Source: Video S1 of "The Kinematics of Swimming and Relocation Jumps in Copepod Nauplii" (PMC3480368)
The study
The authors use high-speed video to describe how nauplii (larvae) of three marine planktonic copepods, Temora longicornis, Oithona davisae and Acartia tonsa, move, following the body and the three pairs of appendages used in propulsion: antennules, antennae and mandibles.

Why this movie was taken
It gives example jumps of T. longicornis nauplii. Two clips of different animals: #1, body length 0.101 mm, and #2, body length 0.346 mm (excluding caudal armature). The first frame shows a small animal in a wide field and the last a large one in a tall field, so they are presumably #1 and #2. Untreated cultured animals swim freely in seawater with suspended algal prey cells, at 16°C. Plain transmitted halogen light, no fluorescent marker; animals look dark on grey. Recorded at 2000 or 2200 frames per second (about 0.5 ms between recorded frames) and played 250 times slower; many file frames are repeats. No scale bar or clock; body length gives the scale.

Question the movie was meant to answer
How do the appendages and the body move during a jump, and does this look different in a small and a large nauplius?

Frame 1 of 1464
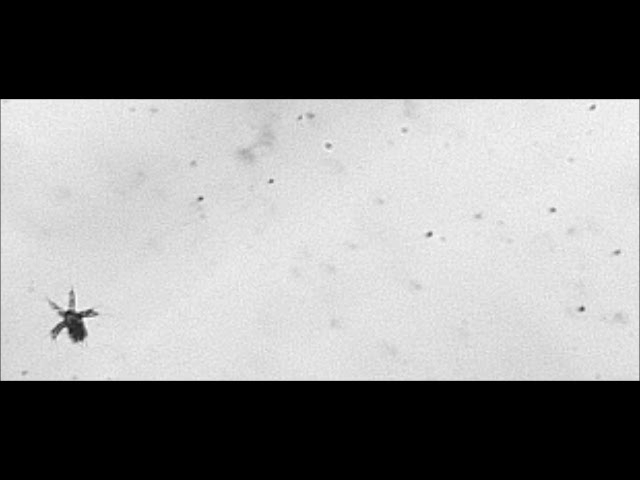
This small *Temora* nauplius is poised with its limbs spread around a compact, unsegmented body, a posture that fits the ready position before a jump, though one frame cannot show whether it is still. Four limbs stand out clearly: two point forward, probably the antennules, and two reach out to the sides, probably antennae, with the mandibles hidden against or overlapping them. The rounded rear lies opposite the antennules. The scattered specks are probably algal prey, and they can serve as rough markers of water movement.

The nauplius swims by rowing. Muscles swing the three limb pairs backward against the water in a power stroke, then bring them forward in a recovery stroke. At 0.1 mm, viscosity dominates and coasting is brief, so a stroke that simply reversed itself would gain almost nothing. In copepod nauplii generally, limbs beat back one pair after another but return closer together, with their setae folded to lower drag, which leaves a net forward gain. Jumps relocate the animal or help it escape.

The movie tests how limb timing produces body motion, and whether a nauplius over three times longer, for which inertia matters more, slips back less between strokes.

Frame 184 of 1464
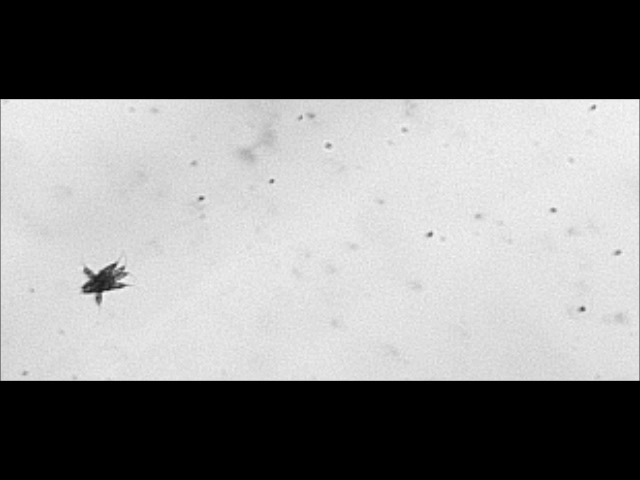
The nauplius has left its rest posture and is now rowing. It first held still with its limbs spread, confirming the poised state, then turned by about 50°: the limbs on one side swept back while the antennule and antenna opposite stayed forward, and the body swung toward its later heading. Uneven strokes probably produced this turn, although some out-of-plane roll is possible.

The limbs then gathered forward close to the midline, and the body slipped slightly back. The power stroke ran from back to front: the mandibles swung rearward, then the antennae, and the antennules last. Once all limbs lay swept back along the trunk, the animal had advanced about one and a half body lengths.

The antennules and antennae are now returning forward together, their setae trailing. The short mandibles are ahead in the cycle: they came forward first and have already swung rearward of square, so they are starting the next stroke while the front pairs finish recovery. The body has gained nothing meanwhile and has slipped back a little. Forward gain stops almost with the thrust, as expected when viscosity dominates. Distant specks stay put, so the nauplius is swimming, not drifting with the water.

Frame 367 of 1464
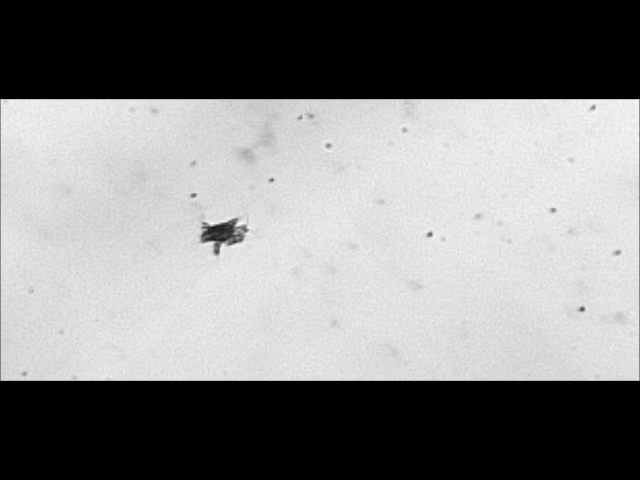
The nauplius is now chaining rowing beats into one sustained jump. It completes two near-identical cycles, gaining almost two body lengths per cycle along a nearly straight path. In each, the mandibles sweep back first, the antennae follow while the antennules still point forward, and the antennules go last, until all lie folded against the trunk. This repeat strengthens the case for a staggered back-to-front power stroke, which probably spreads thrust over time. In *Temora*'s feeding beat, too, the mandibles start, followed by the antennae and then the antennules (PMC3483301).

Advance comes almost entirely while limbs sweep back. The body then stalls and slips back about a tenth to a fifth of its length as the antennules and antennae return together. The mandibles finish their return ahead of them, stick out sideways, and begin the next stroke early, so thrust can resume as soon as the front limbs are in place.

As the nauplius passes an algal cell just over a body length to its side, the cell shifts backward by about a fifth of a body length during the antennules' sweep, then stops without returning. Distant cells stay put, so the stroke pushes mainly nearby water.

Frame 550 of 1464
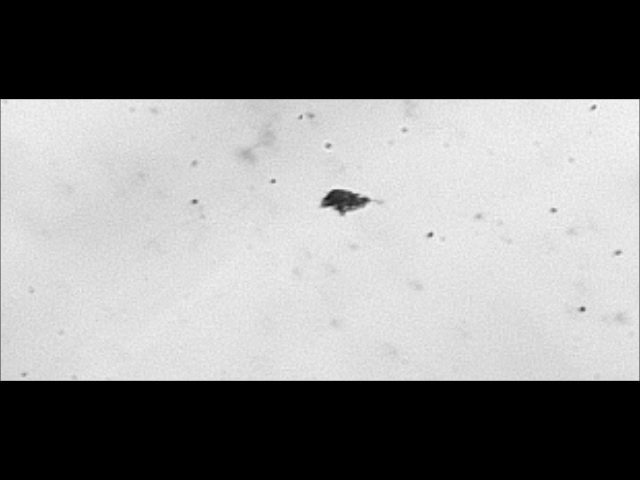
The nauplius rolls about its long axis while it keeps its rowing rhythm. At the start of this stretch the limbs spread to both sides of the trunk; two strokes later the animal is seen nearly from the side, with a smooth arched back, all its limbs beneath it and the antennules overlapping in line. The limb reaching out from the trunk looks short now because the limbs point partly toward and away from the viewer, not because the beat has changed. The roll probably comes from slight left-right differences between strokes.

Thrust does not suffer: each stroke still carries the nauplius nearly two body lengths, along a course that bends by only a few degrees. In both strokes the antennules lead while limbs behind them trail, then all fold against the trunk. Each recovery again costs about a tenth to a fifth of a body length, the price of drawing limbs forward where viscosity dominates; setae probably fold to keep it small.

Nearby algae reveal the flow. One cell is nudged aside as the nauplius comes abreast, then drawn back toward its path. Another, already behind, moves inward during the first stroke and stops, suggesting that water fills in behind the animal and its motion dies quickly.

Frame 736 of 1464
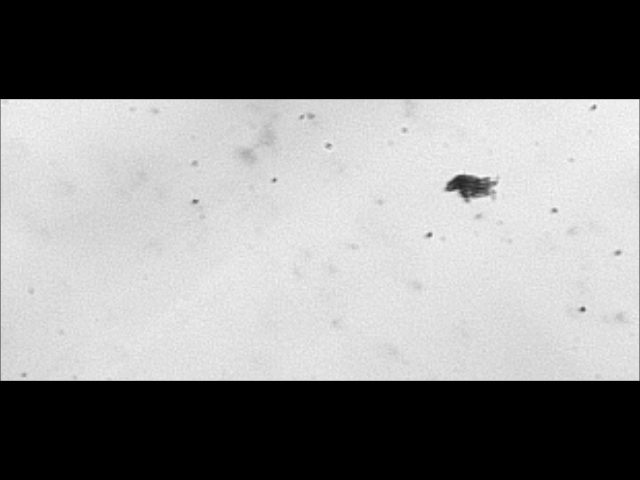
The nauplius adds two more rowing cycles, each again gaining almost two body lengths, so it shows no clear loss of advance so far. It is most nearly side-on in the first of them, its antennules lying one behind the other as a single forward rod. In the second, the antennules still point straight ahead while an antenna juts obliquely backward, then they part to either side before all limbs fold against the trunk. The beat again runs from back to front, and the parted antennules show that the animal is no longer edge-on: it has rolled partly back, or on round. Its course meanwhile bends by roughly another ten degrees.

Each recovery costs about a tenth to a quarter of a body length in backward slip, small beside the gain. Folding the limbs and setae probably helps keep it low.

In the latest recovery several limbs project forward together as a loose fan with outturned tips, much as in the first recoveries of the jump. This fits the antennules and antennae returning nearly together, seen again at an angle that separates left from right.

A sharply focused alga more than a body length to the side barely moves as the nauplius passes. Limbs sweeping partly toward and away from the viewer may also spare it.

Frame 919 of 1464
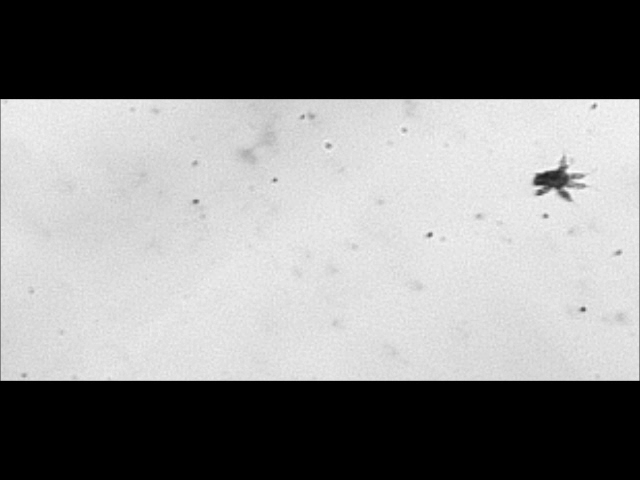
The nauplius makes one more full stroke of about two body lengths, then appears to end the jump. This stroke gives the clearest view yet of the back-to-front beat: the antennae swing out sideways while the antennules still point ahead, then the antennules stand at right angles to the body with the other limbs already folded.

After the limbs return forward, they do not fire the next stroke on schedule. The mandibles swing slowly rearward and the antennae spread outward while the antennules stay pointing ahead, so the limbs come close to the starting pose. The order is that of a power stroke, run slowly. The body creeps ahead by about half its length meanwhile, probably because this slow outward and backward swing pushes weakly. A very slow start to another stroke remains possible.

The antennule sweep pushes a nearby alga outward and backward by about a quarter to a third of a body length. The alga is drawn briefly forward as the limbs return, then moves partway back inward and nearly stops.

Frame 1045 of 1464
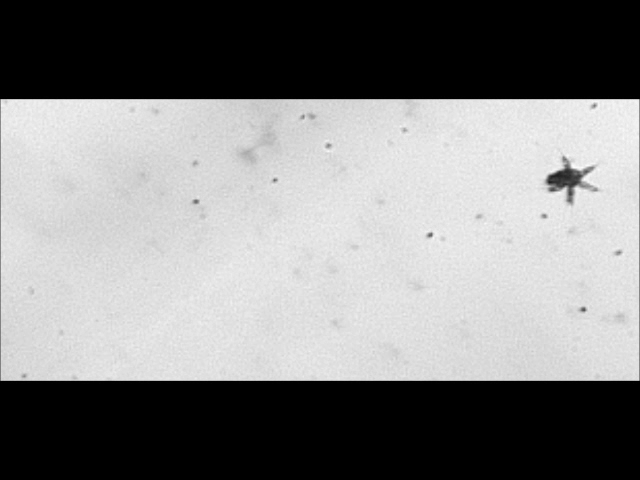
The nauplius settles back into its ready posture, so the jump is over. More time passes than a whole earlier rowing cycle took, yet no power stroke fires, which makes the slow start to another stroke that I left open unlikely.

The antennules part from nearly parallel to a wide V, while the antennae swing from obliquely forward to roughly square with the body. The visible mandible stays directed backward, close to the trunk. Most of this happens early, then the limbs nearly stop.

The body creeps ahead by a further third or so of its length and slows along with the limbs. This matching slowdown supports weak thrust from the backward-swinging antennae; simple coasting should have died sooner at this size, and steady sinking would not fade this way. The nearest alga barely shifts, so the slow swing stirs little water. Probably the muscles are gently resetting the limbs, leaving them cocked for another jump.

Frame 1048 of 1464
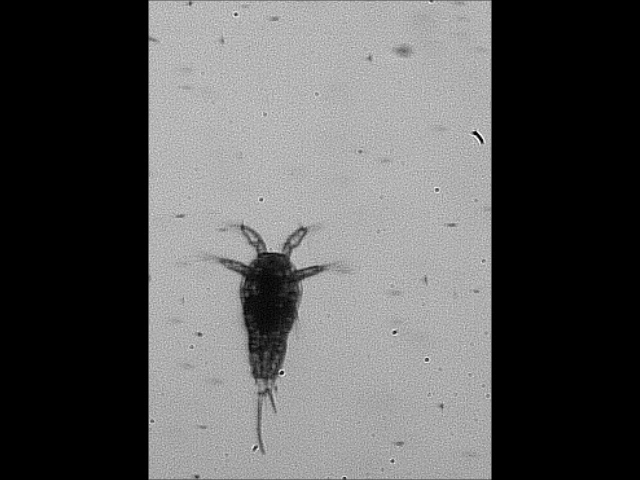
The movie now turns to a different animal, the larger nauplius, so this is a change of subject and not growth or movement. It holds a posture much like the small one's ready pose: antennules angled forward, antennae out to the sides. The mandibles are not clearly visible and probably lie against the trunk. One moment cannot show whether it is at rest.

Its long, tapering trunk and unequal caudal spines fit a late naupliar stage, in which the hind body has lengthened through successive moults. Feathery setae fan out from the limb tips, and these probably widen the paddles during the power stroke. The limbs look shorter relative to the body than in the small nauplius, though viewing angle may contribute.

Being over three times longer, it should feel inertia more. If so, it should coast between strokes and slip back less than the small animal's tenth to a fifth of a body length.

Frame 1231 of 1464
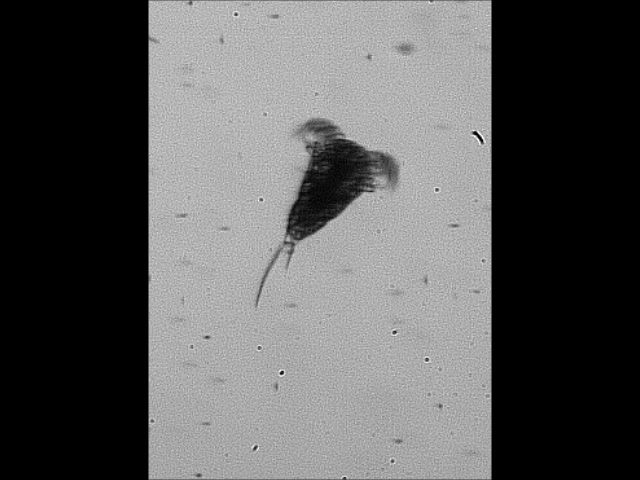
The larger nauplius has launched its jump, turning before thrusting, much as the small one did. First it resets slowly: the antennae swing from obliquely forward to square with the body, the antennules draw closer together, the short mandibles emerge beside the trunk, and the body creeps ahead slightly.

The limbs on one side then sweep out and back while the opposite antennule still points forward, and the body pivots by a little under 30° toward that opposite side. Unequal thrust probably drives this turn, so steering seems to come from left-right limb timing, perhaps with some roll.

As the swept limbs gather forward again, the body slips back by about 6% of its length. A power stroke then carries the animal about a whole body length. The mandibles go first, then the antennae, then the antennules, and the body moves fastest, at roughly 80 mm/s, as the two front pairs sweep.

The body slides on for about a tenth of its length with every limb already folded, then stops within 2 to 3 ms. This fits a brief glide on inertia. Now the antennules and antennae come forward with their tips curved backward, as setae dragged through the water would be, and the body stands almost still.

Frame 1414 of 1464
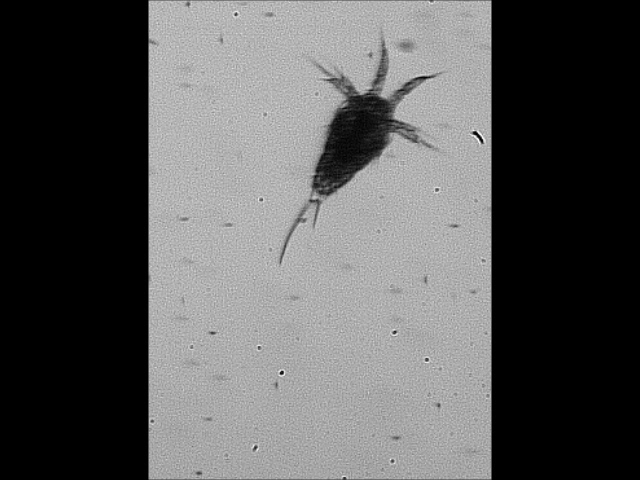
The larger nauplius finishes its recovery stroke and resets to its ready posture instead of rowing again. All three limb pairs can now be told apart: simple antennules point forward, branched antennae flank them, and two short side limbs, almost certainly the mandibles, briefly stick out before swinging back against the trunk. The antennules and antennae then fan apart, quickly at first and then more slowly, until they nearly stop.

The body almost stalls while the limbs come forward, slipping back by 2% of its length at most. It then speeds up as the mandibles fold back and the antennae open, before slowing with the limbs after gaining nearly half a body length. Coasting alone cannot explain speeding up after a stall, so the opening limbs probably supply weak thrust, as in the small animal, though inertia may prolong the glide.

Such slight slip, here and after the turn, fits the idea that larger nauplii lose less during recovery, but these are two recoveries of one animal. The trunk also looks shorter than at the start, so the animal has probably pitched out of the plane, which hides part of its movement.

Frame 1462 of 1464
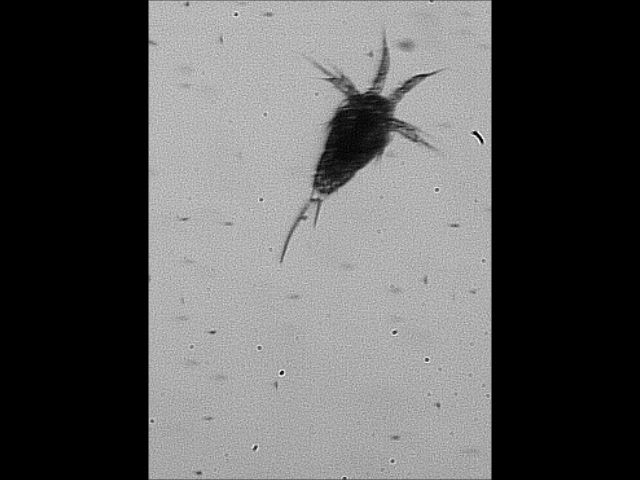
The larger nauplius now holds its ready posture, so its jump is over. The antennules and antennae stay spread at nearly the same angles, and the body creeps ahead by only about one percent of its length, little more than the slight shift of some algae. Forward motion has faded along with limb motion, so little momentum or thrust remains. Fine setae show slightly more clearly beside the trunk, probably the mandible tips settling or coming into focus.

Both animals used the same basic programme: turn, back-to-front power stroke, recovery, then a slow reset that probably adds weak thrust. The small nauplius chained several strokes and slipped back about a tenth to a fifth of a length between them, whereas the large one made one main stroke after its turn and slipped back only about 6% and then at most 2%. That fits inertia mattering more at larger size, but with one animal of each size and different stroke numbers, body shape, stage or behaviour could also contribute.

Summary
A *Temora* nauplius swims by rowing: the limb pairs sweep back in staggered order, then return forward. The rate at which images repeat in each clip fits playback at 30 frames per second, so one file frame is about 0.13 ms of real time.

The small nauplius waits with limbs spread, turns by about 50° with uneven limb strokes and completes its first power stroke, a gain of 1.5 body lengths, by frame 184. It then chains seven more cycles, each about 94 frames (12.5 ms, or 80 beats per second), and its last power stroke ends near frame 816. Each cycle gains 1.7 to 1.9 body lengths and then loses roughly a tenth to a fifth of a length to slip. Meanwhile the animal rolls nearly side-on, most so around frame 610, then shows its limbs spread again, and its course bends by about 20°. It travels about 15 body lengths (1.5 mm) in all, including nearly one length of slow creep while its limbs reset until frame 1045.

The large nauplius (from frame 1048) turns by just under 30°, slips back about 6% of its length, makes one main stroke of about one body length and is in recovery by frame 1231. It nearly stalls, regains speed as its limbs open by frame 1414, and is almost still at 1462.

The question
The movie answers this partly. Power strokes run from back to front: mandibles, then antennae, then antennules, until all are folded. The mandibles start the next stroke while the front pairs are still returning (frames 172–190 and 268–292 in the small animal, 1246–1276 in the large one). The antennules and antennae return nearly together. The body advances mainly during the sweep and stalls or slips during recovery.

The large nauplius shares the programme but makes one main stroke, gains less relative to its length, and slips less (about 6% and at most 2% in two recoveries). It peaks at roughly 80 mm/s against about 30 mm/s, so its Reynolds number is near 25 against 2 to 3, and it glides for about a tenth of a length with limbs folded (frames 1207–1225). With one animal per size, and the large one probably pitching out of the plane, the movie cannot attribute the difference to size.

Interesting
Slow resetting moves the body. Both nauplii creep forward as limbs open after the last stroke (frames 838–1045 and 1240–1414), and the large one speeds up after a stall. The limbs move in power-stroke order but slowly, so they may supply weak thrust. I am confident of the movement, less of its cause. Limb-angle tracking with a drag model that includes inertia could separate thrust from gliding.

Steering precedes thrust. Both animals turn while limbs on one side sweep back and those opposite stay forward, so left-right timing may set heading. *Oithona* nauplii also often begin an attack with a lateral turn by an asymmetrical power stroke (PMC3483301). The later roll of the small animal suggests that slight imbalance continues through the jump. Two synchronised cameras would test it.

The small nauplius leaves a brief, local wake. Some algae near its path shift by up to a third of a body length and may partly return, but distance alone does not decide this: of two cells about 1.2 lengths from the body centre, one moved by a fifth of a length (frames 313–349) and the other barely moved while the animal was side-on. Flow probably depends on the plane in which the antennules sweep. A small wake could limit signals to predators that sense flow, which is a guess. Particle imaging velocimetry and predator trials could test it.

